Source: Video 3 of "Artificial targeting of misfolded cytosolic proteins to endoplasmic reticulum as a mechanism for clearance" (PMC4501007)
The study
The authors ask how mammalian cells handle misfolded cytosolic proteins, and where in the cell these proteins are found. One test protein is NAT1 R64W, a naturally occurring, aggregation-prone variant of a cytosolic enzyme (arylamine N-acetyltransferase 1). They use live imaging, cell fractionation and drugs that block the proteasome or protein synthesis.

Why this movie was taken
It is the comparison for movies in which cycloheximide was added to stop protein synthesis. Human 293T cells expressing EGFP-NAT1 R64W and mCherry-Sec61β (an endoplasmic reticulum marker) were treated for 6 h with 2 µM MG132, a proteasome inhibitor, then moved to fresh medium without MG132 and, here, without cycloheximide, so new protein can still be made. Spinning disc confocal, maximum intensity projection, one image every 5 min; 96 frames. The caption says EGFP and mCherry are both displayed, but the frames seen are a single greyscale panel, probably EGFP; this is unsure. No clock or scale bar is visible.

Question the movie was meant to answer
After the proteasome inhibitor is removed while protein synthesis continues, what happens over time to the EGFP-NAT1 R64W signal, its distribution, and the cells?

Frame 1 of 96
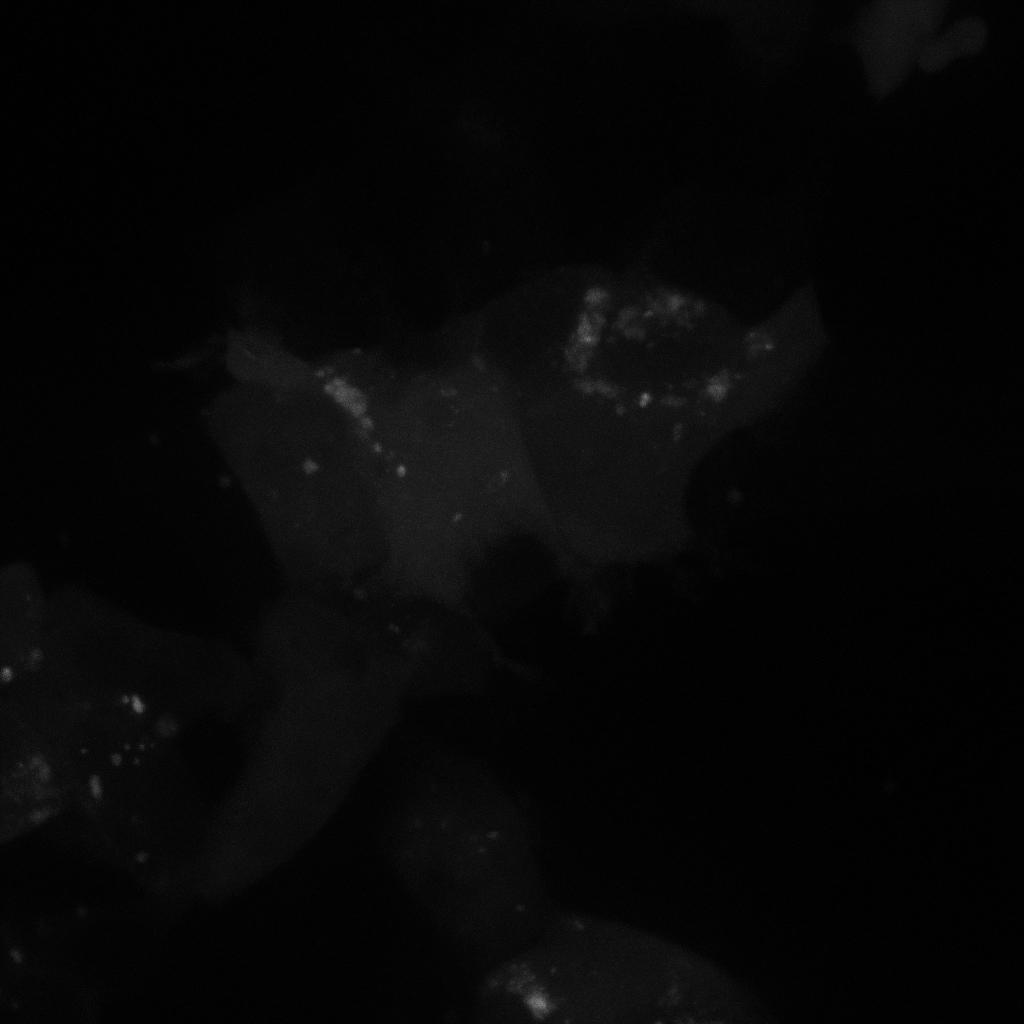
These 293T cells are making NAT1 R64W, a variant enzyme that folds poorly in the cytosol. Chaperones normally hold or refold such protein, and ubiquitin ligases mark what cannot be rescued for the proteasome. Six hours of MG132 blocked that exit, so misfolded copies would have accumulated and aggregated. MG132 is a reversible inhibitor, so washing it out should let degradation recover while ribosomes keep supplying new protein. The movie therefore follows a balance between synthesis, aggregation and clearance, which the cycloheximide movies tip by stopping synthesis.

At the start, the cells hold the protein in two states. A faint, even haze fills the cell bodies, as expected for soluble EGFP-NAT1 R64W, and brighter granules and irregular clusters stand out against it as probable aggregates. The haze with discrete clumps fits EGFP better than an ER network marked by Sec61β. One cell carries clumps in a broken ring around a darker oval, probably its nucleus, where ER is also abundant, though this single projection cannot show whether they touch it. A neighbour has an elongated cluster trailing into small dots, while other cells have few or no granules. Aggregate load thus differs among cells, probably reflecting unequal expression as well as quality-control capacity.

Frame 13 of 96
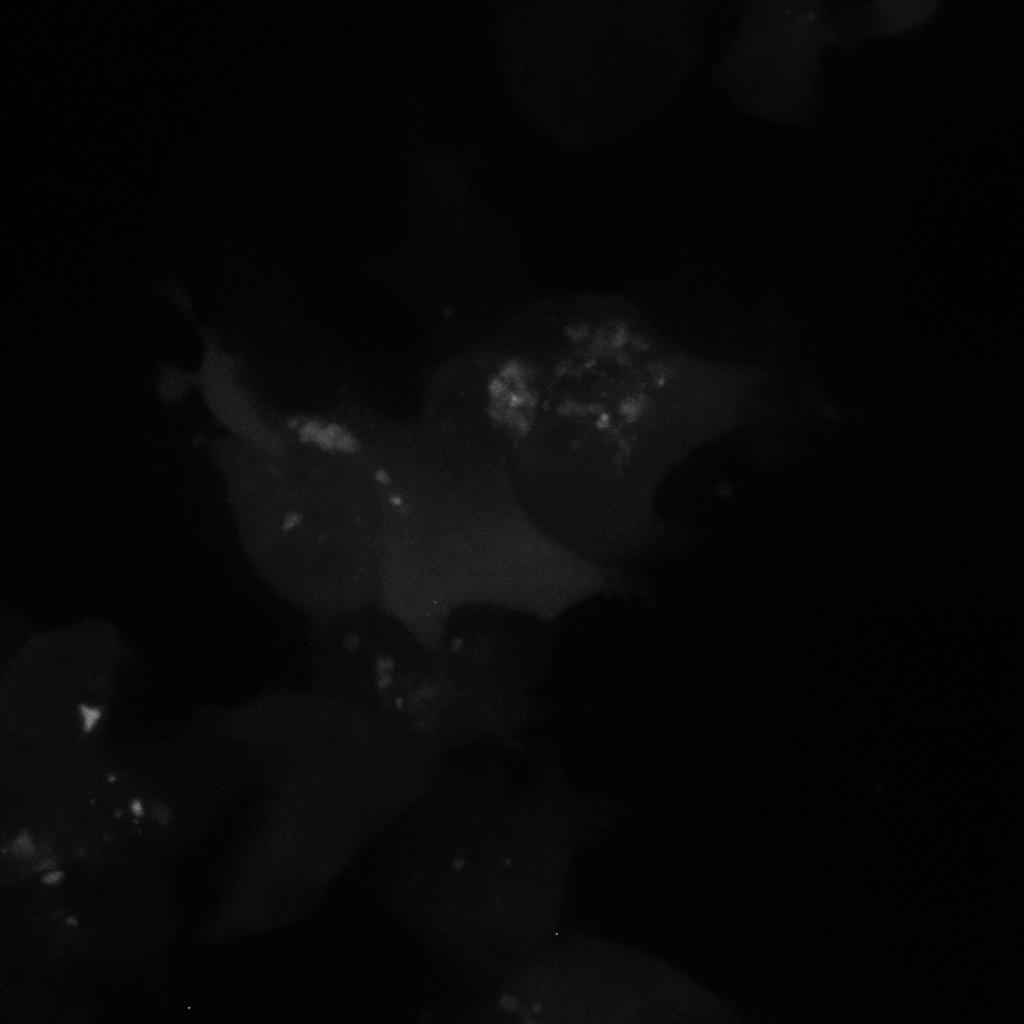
Over the first hour the cells rearrange their NAT1 R64W aggregates much more than they clear them. In the upper cell group, the broken ring draws in: one side gathers gradually into a compact cluster, while the rest becomes a looser group of granules. The neighbouring elongated cluster shortens and thickens, leaving two dots separate from its tail. Aggregates probably coalesce through collisions or microtubule-based transport, though cell movement and projection could also bring them closer together. A dimmer cell below the bright central cell does more than rearrange: where it had only a few barely visible granules, it now holds a small, brighter group, so a new deposit is probably forming.

The haze persists, and is still clear in the central cell, so soluble protein remains. Continued synthesis could replace what recovering proteasomes degrade, but steady signal cannot reveal either rate. A few small dots in that cell fade from view; they may have dissolved, merged or been degraded.

My earlier reading of one nucleus encircled by clumps is now less secure: granules cross the dark oval, and the compact cluster sits near a cell border, so two overlapping cells may have formed the ring.

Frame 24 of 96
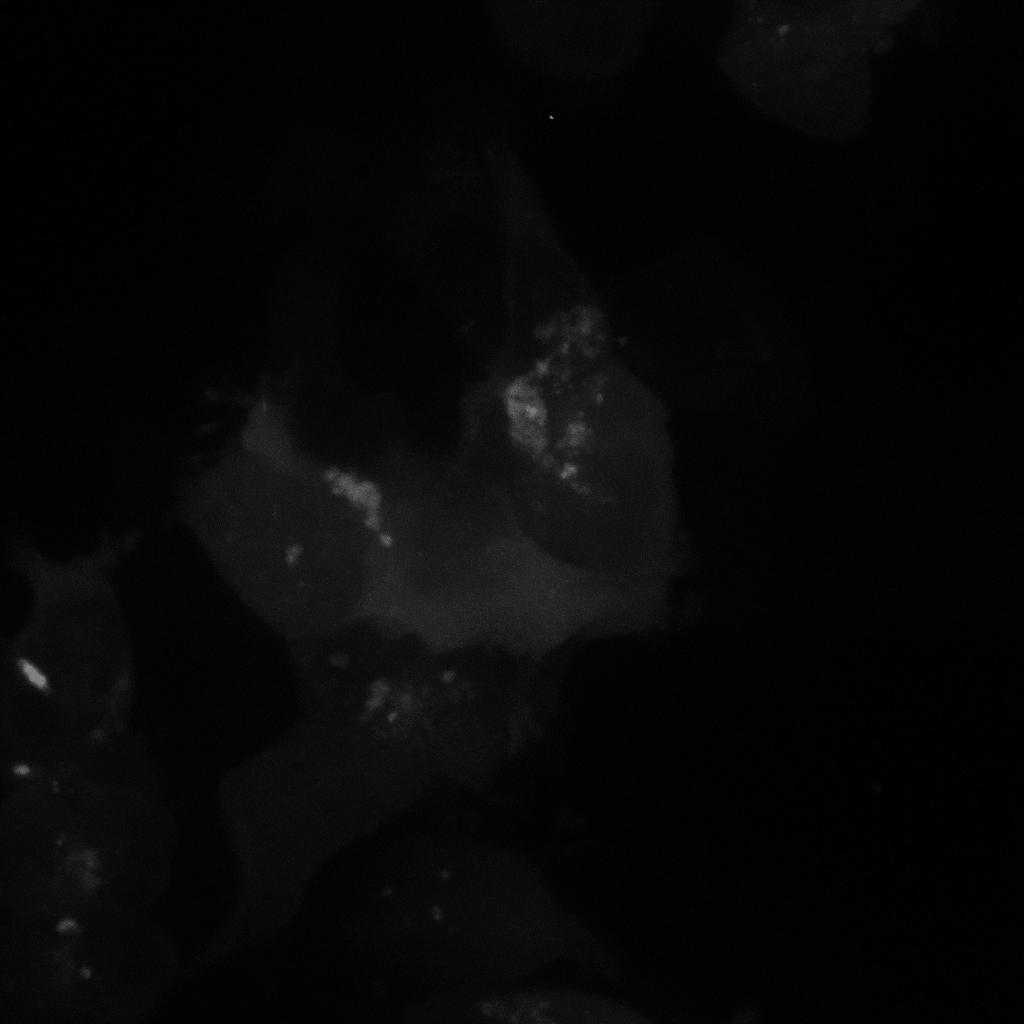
The cells keep gathering NAT1 R64W into fewer, larger deposits, with no clear net clearance almost two hours after washout. The elongated cluster offers the clearest case: its two outlying dots draw closer, the nearer one joins its tail over roughly half an hour, and the second ends up almost touching it. Stepwise, one-directional approach fits transport along microtubules toward a collecting site, as known for aggresomes, but the host cell also changes shape and could carry the deposits together.

In the upper group, the loose granules crowd toward the compact cluster as the cells shift and one extends a thin process. The cluster itself persists, and overlap still prevents assigning all this material to one cell. At the left, a brighter aggregate changes from a wedge to a rod, perhaps by turning or reshaping.

Haze remains in the central cell, so soluble protein is still present. Synthesis may be offsetting recovering degradation, though slow proteasome recovery would look similar.

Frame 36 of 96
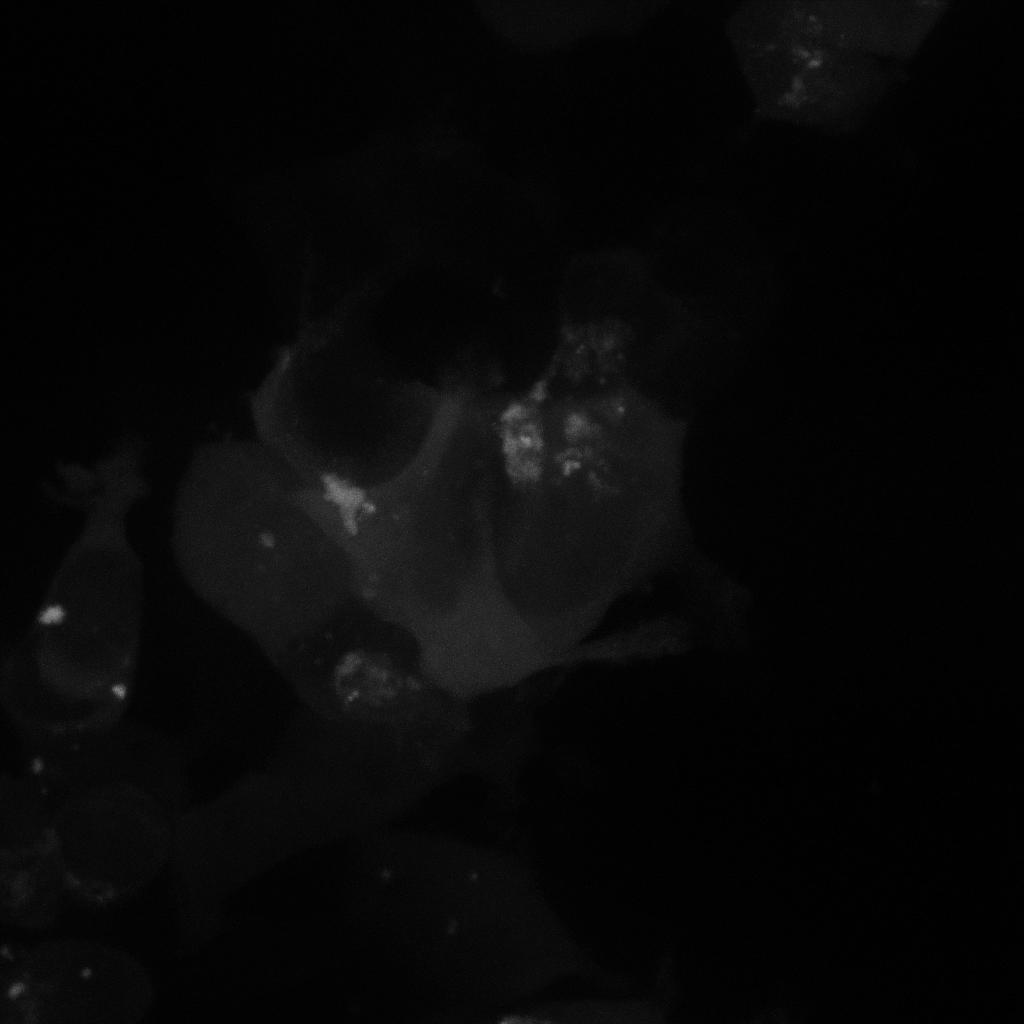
Nearly three hours after washout, the cells are consolidating NAT1 R64W, and some are adding to their deposits. The elongated deposit gathers in its last outlying dot: it swings around the tail, then merges or nearly merges as the whole deposit draws into a compact, branched mass. The host is the bright central cell, which meanwhile reshapes around a dark, rounded region, probably a dim neighbour, so microtubule transport and cell contraction both remain possible causes. In the cell below, granules become a rounder cluster whose signal above the haze roughly doubles over the hour, more than simple regrouping of the visible granules would give. Fresh protein joining the cluster would explain it, though material rising into the imaged depth could contribute.

The upper-right cell goes the same way: one or two faint dots become a string of granules, mostly over the second half hour. This may also be new aggregation, although the cell moves, and material could have come in from outside the imaged area or depth.

A clearer gap now separates the compact cluster from its loose granules, supporting overlapping cells there. The central cell keeps its haze, so a soluble pool persists.

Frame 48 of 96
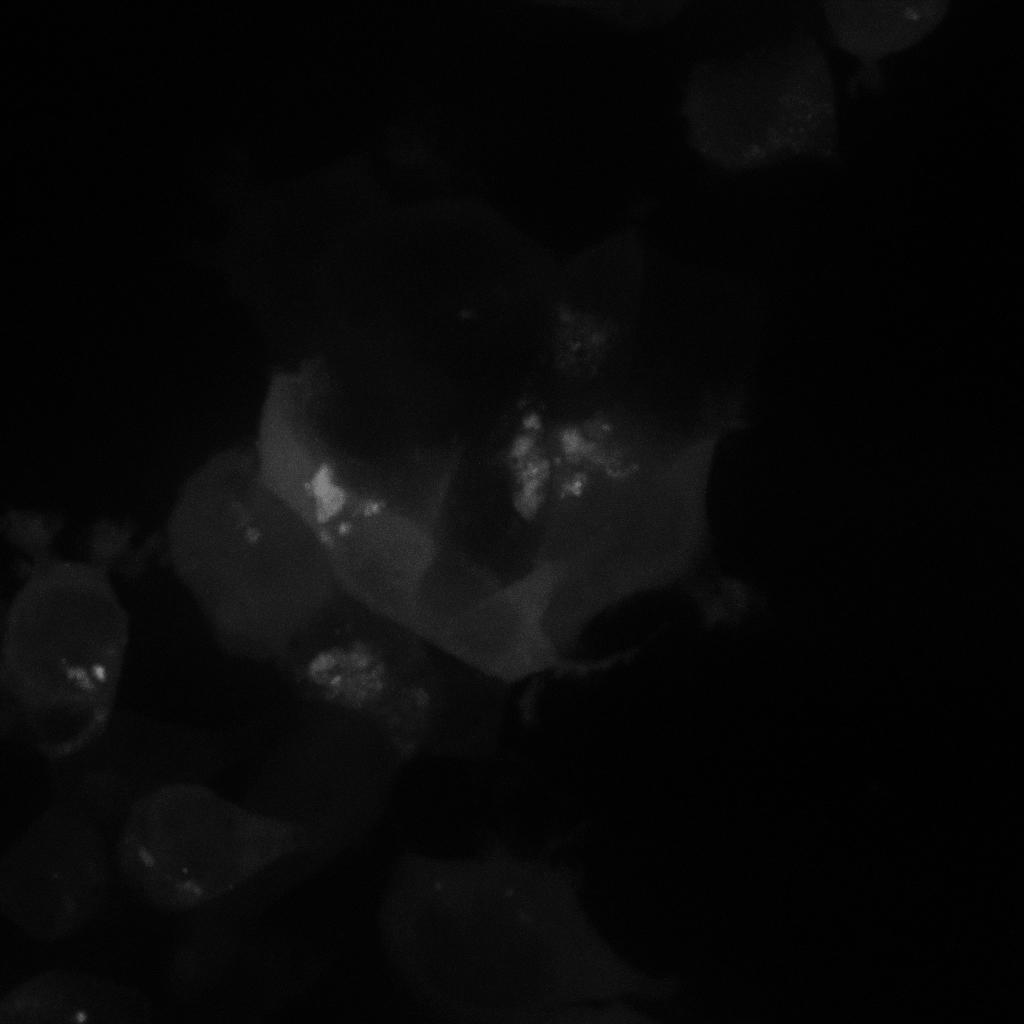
The cells are still moving NAT1 R64W deposits around, and consolidation now proves reversible. The branched deposit extends arms and, in the second quarter-hour or so, sheds small fragments that stay beside a compact main mass. These pieces probably cohere loosely, and pulling by motors or by the reshaping cell could separate them. The left-hand cell does the opposite, bringing two bright aggregates from opposite sides until they lie almost together, as its body rounds up.

In the upper group, the compact cluster stretches into a column of granules along a dark region, perhaps moulded by a neighbouring cell or nucleus. The upper-right cell's string remains visible for most of the hour, then becomes faint and scattered. Dispersal or degradation could explain this, but so could movement out of the imaged depth, so it does not establish clearance.

The large cluster below the central cell gains roughly 40% more signal over the hour, so that cell is still adding visible aggregate. The haze brightens around the branched deposit, but the cell's contraction could thicken it there without extra synthesis.

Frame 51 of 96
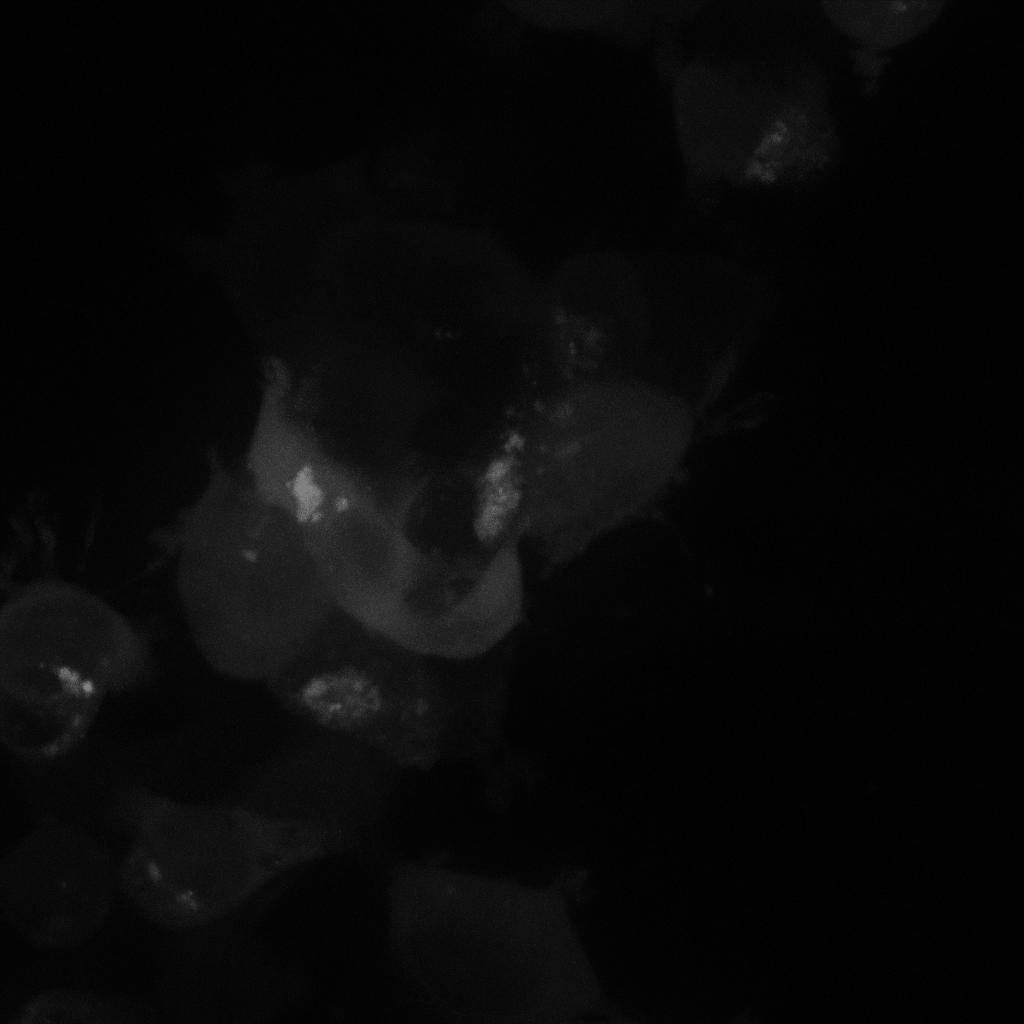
The NAT1 R64W deposits change faster than clearance readily explains, while several host cells pull in their edges. In the upper group, the right-hand cell loses most of its loose granules from view within about 15 minutes, dimming most in the first five, yet its haze remains. Rapid dissolution is possible, but the cell retracts at the same time, leaving thin fibres at its margin, so the granules may have moved beyond the imaged depth. The upper-right cell strengthens that caution: its faint string returns as a bright cluster by the end, too abruptly for new synthesis alone, so its earlier fading probably reflected movement rather than degradation.

The adjacent column persists and tilts without obviously gaining the lost material, which further supports two separate cells. The cell with the branched deposit withdraws its far end into a smooth crescent. Its shed fragments become fewer and lie closer to the main mass, probably through partial recapture.

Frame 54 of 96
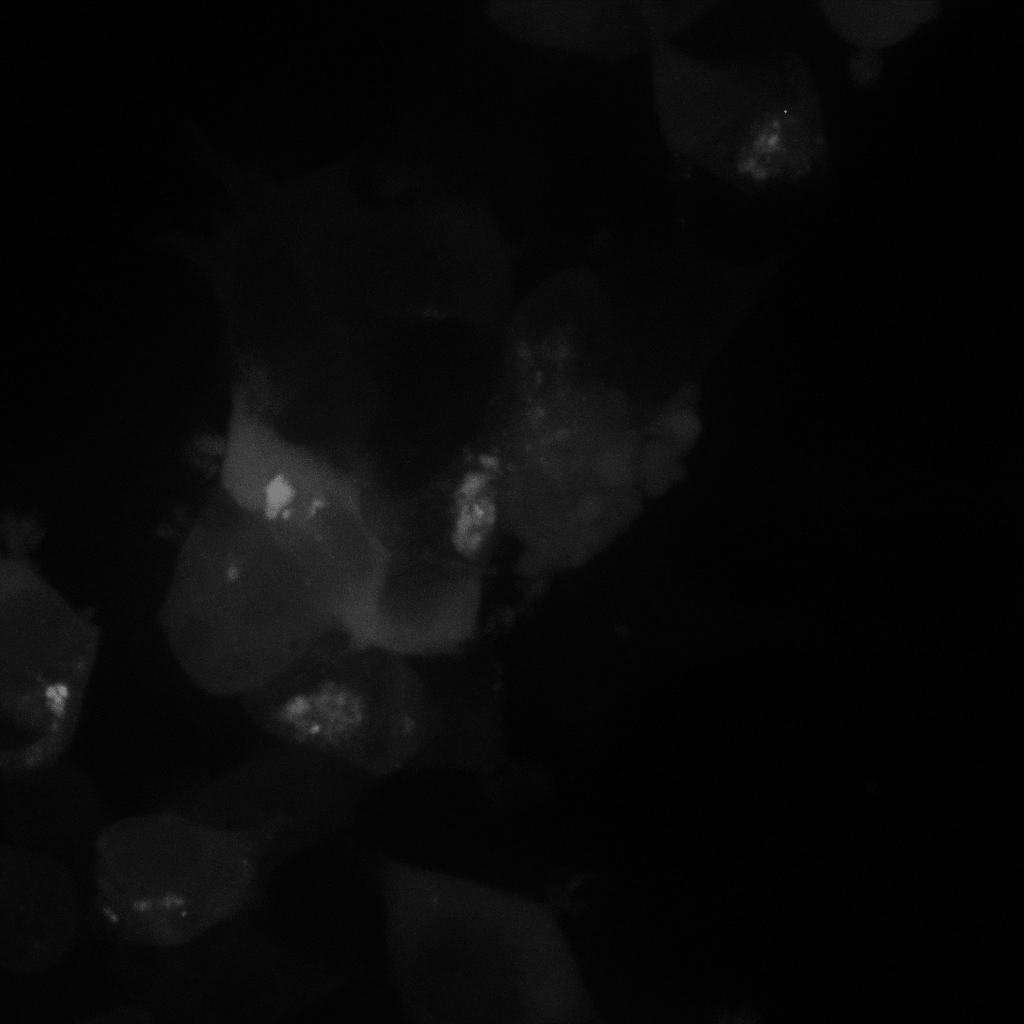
The cells are now contracting at their surfaces as well as rearranging NAT1 R64W. In the upper group, the right-hand cell becomes lumpy within about five minutes, and by the end rounded lobes bulge from its retracting outer margin. These are probably blebs: cortical actomyosin squeezes cytosol outward where the membrane has loosened from the cortex. The lobes carry haze but no obvious granules, which fits a mobile soluble pool and aggregates that stay in the cell body. Similar lobes appear beside a few other cells. Proteotoxic stress, early apoptosis or light damage could all cause this, but the retained haze argues against gross membrane rupture so far.

The right-hand cell's remaining granules persist, so its earlier loss does not continue. The lower-left cell withdraws its long extension and lines its deposits up along one edge, while the left-hand cell compacts its bright aggregates. The branched deposit's main mass persists as its satellite loosens, so clearance is still not evident.

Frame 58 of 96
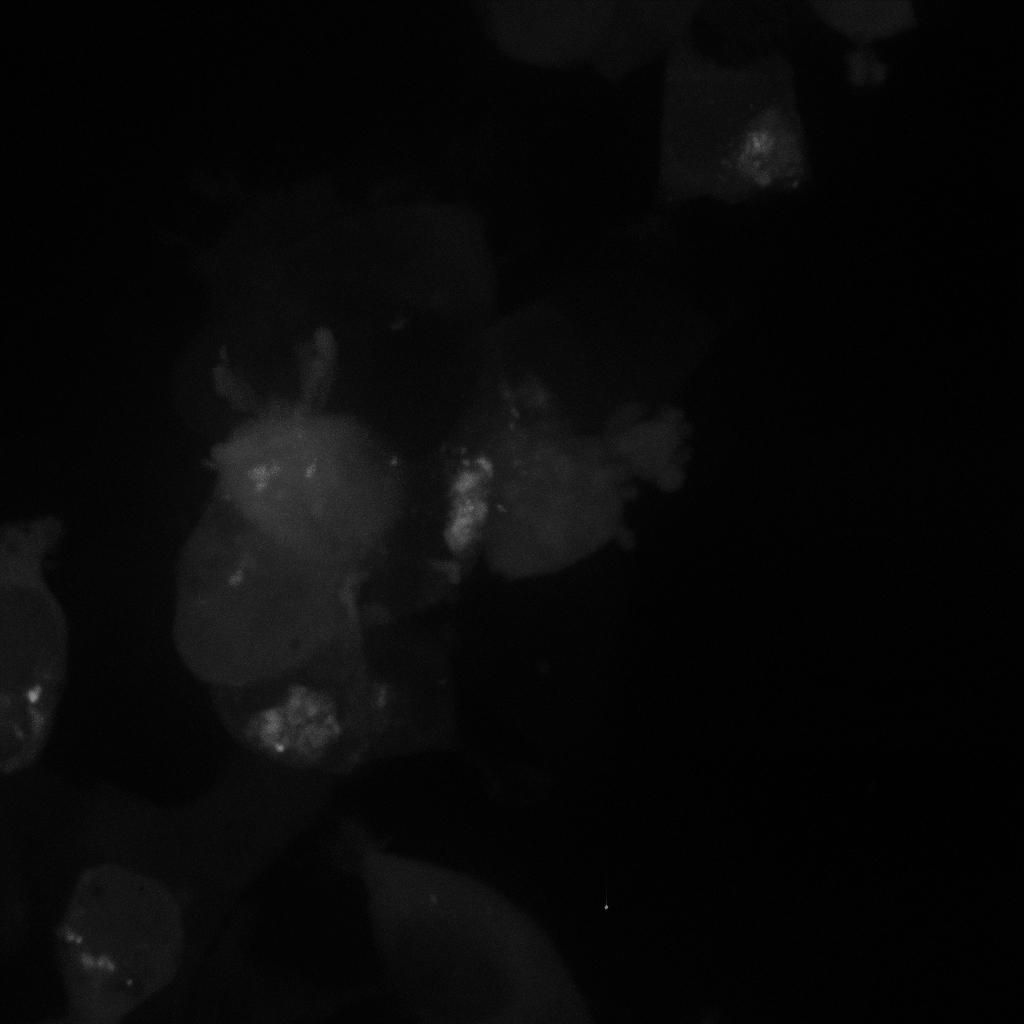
The cell holding the branched deposit pulls itself into a ball, and its large deposit nearly vanishes from view. Its crescent-shaped far end narrows over the first ten minutes, then collapses inward over the next ten as the body swells and its outline blurs. Finger-like, haze-filled projections stand out at its upper edge by the end. Strong actomyosin contraction with loss of adhesion is likely. Entry into mitosis or early apoptosis could drive it, and the projections, resembling blebs or retraction remnants, do not decide between them.

The deposit stays bright until the cell rounds, then breaks into a few dim granules within five minutes, losing about three quarters of its signal above the haze. That is too abrupt for ordinary proteasomal clearance. Rapid dispersal is possible, but the rounding cell may have lifted the deposit out of the imaged depth.

The right-hand cell gathers its blebs to one side while its body smooths. The neighbouring column persists, and the large cluster in the cell below brightens by about 30%, so the loss is confined to the rounding cell.

